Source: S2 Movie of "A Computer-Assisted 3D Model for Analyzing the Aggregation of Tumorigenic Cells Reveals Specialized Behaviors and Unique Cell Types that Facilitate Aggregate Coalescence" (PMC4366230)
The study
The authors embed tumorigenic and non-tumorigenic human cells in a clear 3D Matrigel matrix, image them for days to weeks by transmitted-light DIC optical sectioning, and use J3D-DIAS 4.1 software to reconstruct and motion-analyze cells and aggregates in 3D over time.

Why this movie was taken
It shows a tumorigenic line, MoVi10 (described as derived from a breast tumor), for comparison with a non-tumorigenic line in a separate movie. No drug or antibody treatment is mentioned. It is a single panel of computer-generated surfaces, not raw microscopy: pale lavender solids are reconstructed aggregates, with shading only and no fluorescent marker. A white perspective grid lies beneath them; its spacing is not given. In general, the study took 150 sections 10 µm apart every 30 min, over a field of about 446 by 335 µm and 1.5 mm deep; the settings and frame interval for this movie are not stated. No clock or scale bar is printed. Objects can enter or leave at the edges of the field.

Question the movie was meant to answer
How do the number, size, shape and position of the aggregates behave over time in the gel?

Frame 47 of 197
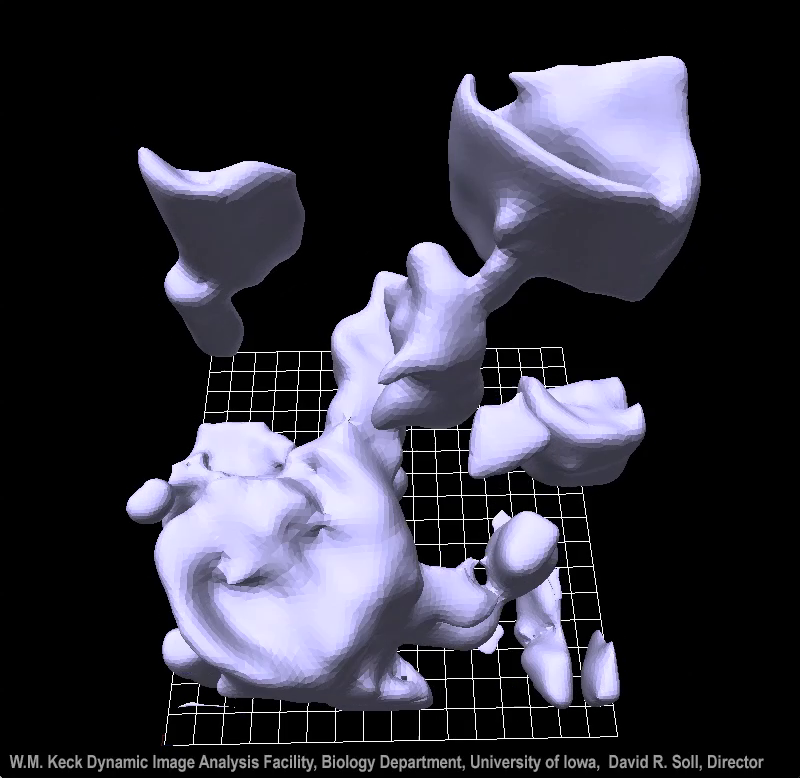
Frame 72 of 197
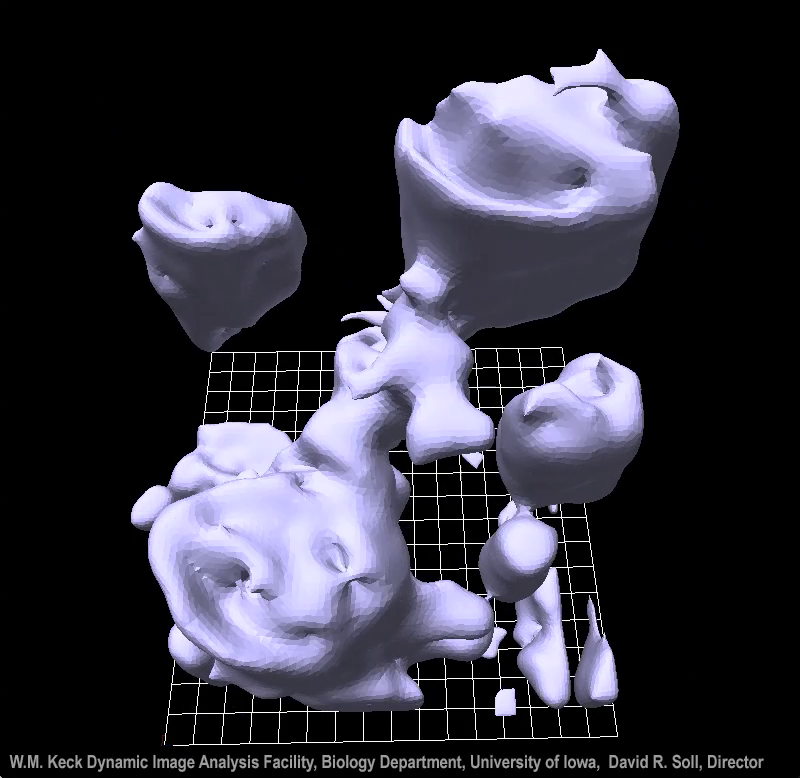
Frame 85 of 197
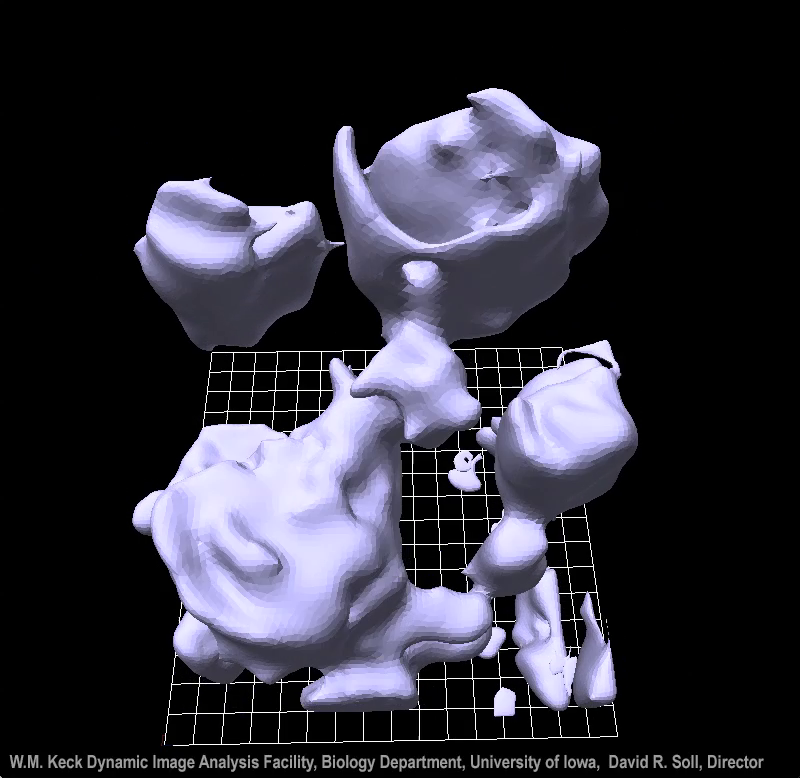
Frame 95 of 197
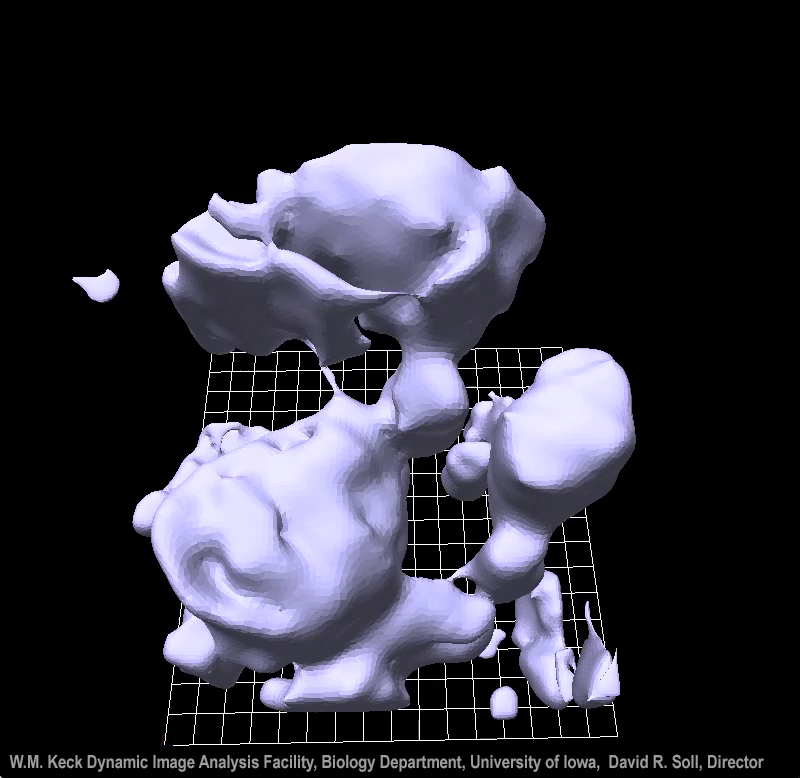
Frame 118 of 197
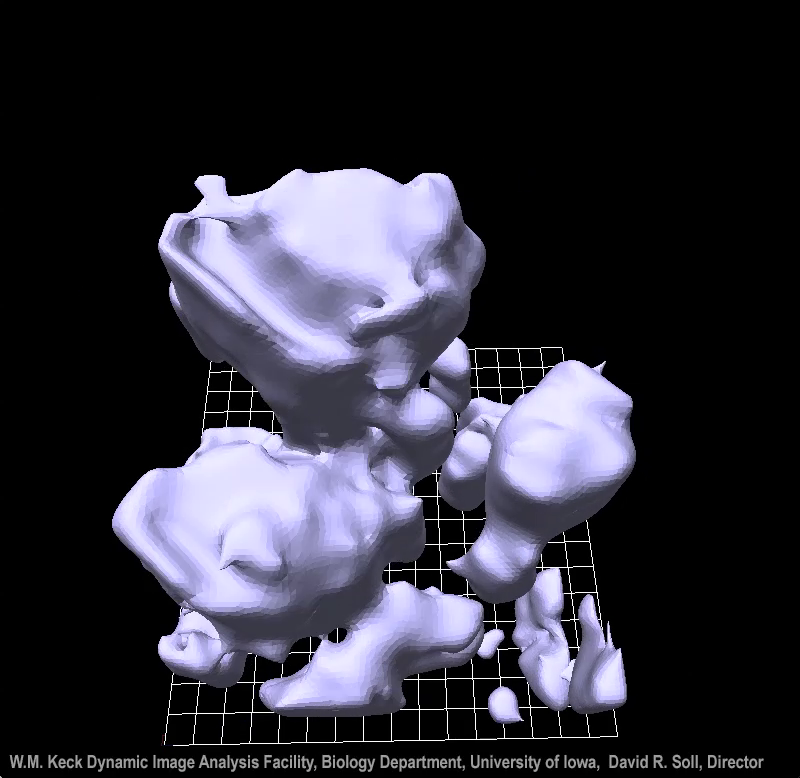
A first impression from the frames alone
A large aggregate crosses the gap toward its future partner before any bridge between them is visible, and travels past the aggregate it is already joined to. Seen: the far aggregate moves steadily toward the opposite peripheral aggregate from about frame 57 and speeds up around 68 to 85, but the first fine spike between them appears only near frame 85. Its only visible junction is with the lobed mass (from about 61), and by frame 85 it stands above that mass and still keeps moving. The partner moves much less. Inference: a contracting link to the lobed mass could start the movement but does not easily explain travel beyond it. The aggregate may be crawling collectively, pivoting on the junction, pulling through strained matrix, or hauled by cells too thin for the surface fit. Established knowledge: contractile cells can align and tense matrix between bodies without touching, though how far this applies in Matrigel is uncertain. The tether-then-pull account in the summary does not cover this step.

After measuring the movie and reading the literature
Tumour clump nears neighbour before visible bridge
In one recorded event, a large clump of breast tumour cells moves sideways towards a second clump before any bridge to it is drawn, but its centre had not yet passed the central mass it was already joined to, so a pull from that mass could explain the approach, though what drives it was not tested.

A tumour aggregate that travels to a neighbour with nothing between them would challenge the source paper's account, in which cells touch, form a cable and contract. What decides this, raw sections of the gap and gel-strain markers, is not available, so cause is untested. This is one event in one movie.

What is seen is real in part. The far aggregate (A) nears its partner (B) while their drawn surfaces stay apart in 66 of 66 frames up to 85; a bridge appears at 86. Over frames 68 to 85 both edges of A shift by more than 80 px. A camera fitted to the floor grid shows that sinking would move A mainly down the picture, yet it went mainly sideways.

The step that made this puzzling, travel past the aggregate it is joined to, is not seen before the bridge. A's centroid lies on the far side of its junction with the central mass in 30 of 30 frames from 56 to 85, the offset falling from about 120 to 43 px. Only the front rim overhangs. A pull by the centre is therefore enough for this approach, and A, larger than B, moving while B hardly shifts sideways fits it better than a pull by B.

The evidence for that pull is mixed. A neck to the centre is drawn at 41-47, earlier than first reported, then lost and regained from about 56. The second episode is followed by the fast phase, but after a lag of about ten frames. The first is not: A began moving near frame 33, about half of that surge came before any neck, and A slowed while the neck was present. I therefore put the centre-pull reading at about 50%.

An unseen link is a serious rival. The authors state that smoothing does not preserve probe cells and that fine filopodia were beyond detection, and they list probes but no facilitators for this line. They also report gel shrinkage and distortion, which I could not exclude, as low-object tracking may be locked to the grid.

Neither of two other movies shows a clear repeat. In S3 the visible body nears only after contact, though its edge creeps before. In the control, 8 of 8 tracked aggregates barely move.

The nearest paper, on melanoma in the same assay, already notes an aggregate moving before cable formation, along a visible projection. What is left is a single three-body case with an unexplained start at frames 33-40.

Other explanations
1. Thin probe cells or filopodia linking A to B or to the centre, lost in the surface fit (about 25%; can act together with the best explanation). For: the authors say smoothing did not preserve probe morphology and filopodia were beyond sensitivity; MoVi10 has probes but no facilitators; spikes leave the neck region towards B at 70-74; it would explain the start at 33. Against: nothing drawn crosses at 76-84. Cannot be tested without raw sections.
2. Gel shrinkage or distortion (about 12%). For: reported by the authors; it would explain movement before any neck; B's template shifts 25 px, mostly down, and the lobed-mass template 21 px up. Against: B shows no matching leftward shift. Templates on low objects gave zero shift but may be locked to the static grid, so they are not a real control.
3. Matrix tension or collective crawling towards B without contact (about 10%). For: no drawn A-B link in 66 of 66 frames; first surge starts unlinked; S3's left edge also creeps before contact. Against: A pauses for about 16 frames; no matrix readout.
4. Perspective, sinking or field clipping alone (about 3%). Against: direction of motion and both edges moving together after 68. For: A enters at the field edge (frames 1-22), so its early shape may be clipped.

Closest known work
Nearest: PMC5338862 (opened in passages), melanoma in the same assay: 'the aggregate and facilitator began moving towards the large aggregate before cable formation, following the path of the projection'. Same: approach before a thick bridge. Differs: there a projection was visible and the small aggregate moved to the large one. Left as new: one three-body MoVi10 event, with no visible projection across the gap, in which the larger aggregate moves.
PMC4366230 (source, opened): contact then contraction.
PMC6590889 (opened in passages): fibroblasts tow or scaffold breast cancer cells; different cell types.
PMC4773852 (abstract only): spheroids orient collagen up to five radii away; collagen, and no spheroid travel in the abstract.
PMC3972096 (abstract only): breast cells and local collagen arrangement.

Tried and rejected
Perspective or sinking as the whole cause: disfavoured. Spliced or repeated frames: no near-zero or outsized step at 57-90. 'Passed the junction before contact': not seen, 30 of 30 frames on the far side. 'Only link from 61': wrong. My own earlier claim that surges and pauses track the centre neck: withdrawn, because only 1 of 2 neck episodes fits. Template tracking of A: unreliable (scores down to 0.53), and low-object templates may be locked to the grid. Speed in micrometres per hour: not attempted, since grid spacing, height and interval are not stated.

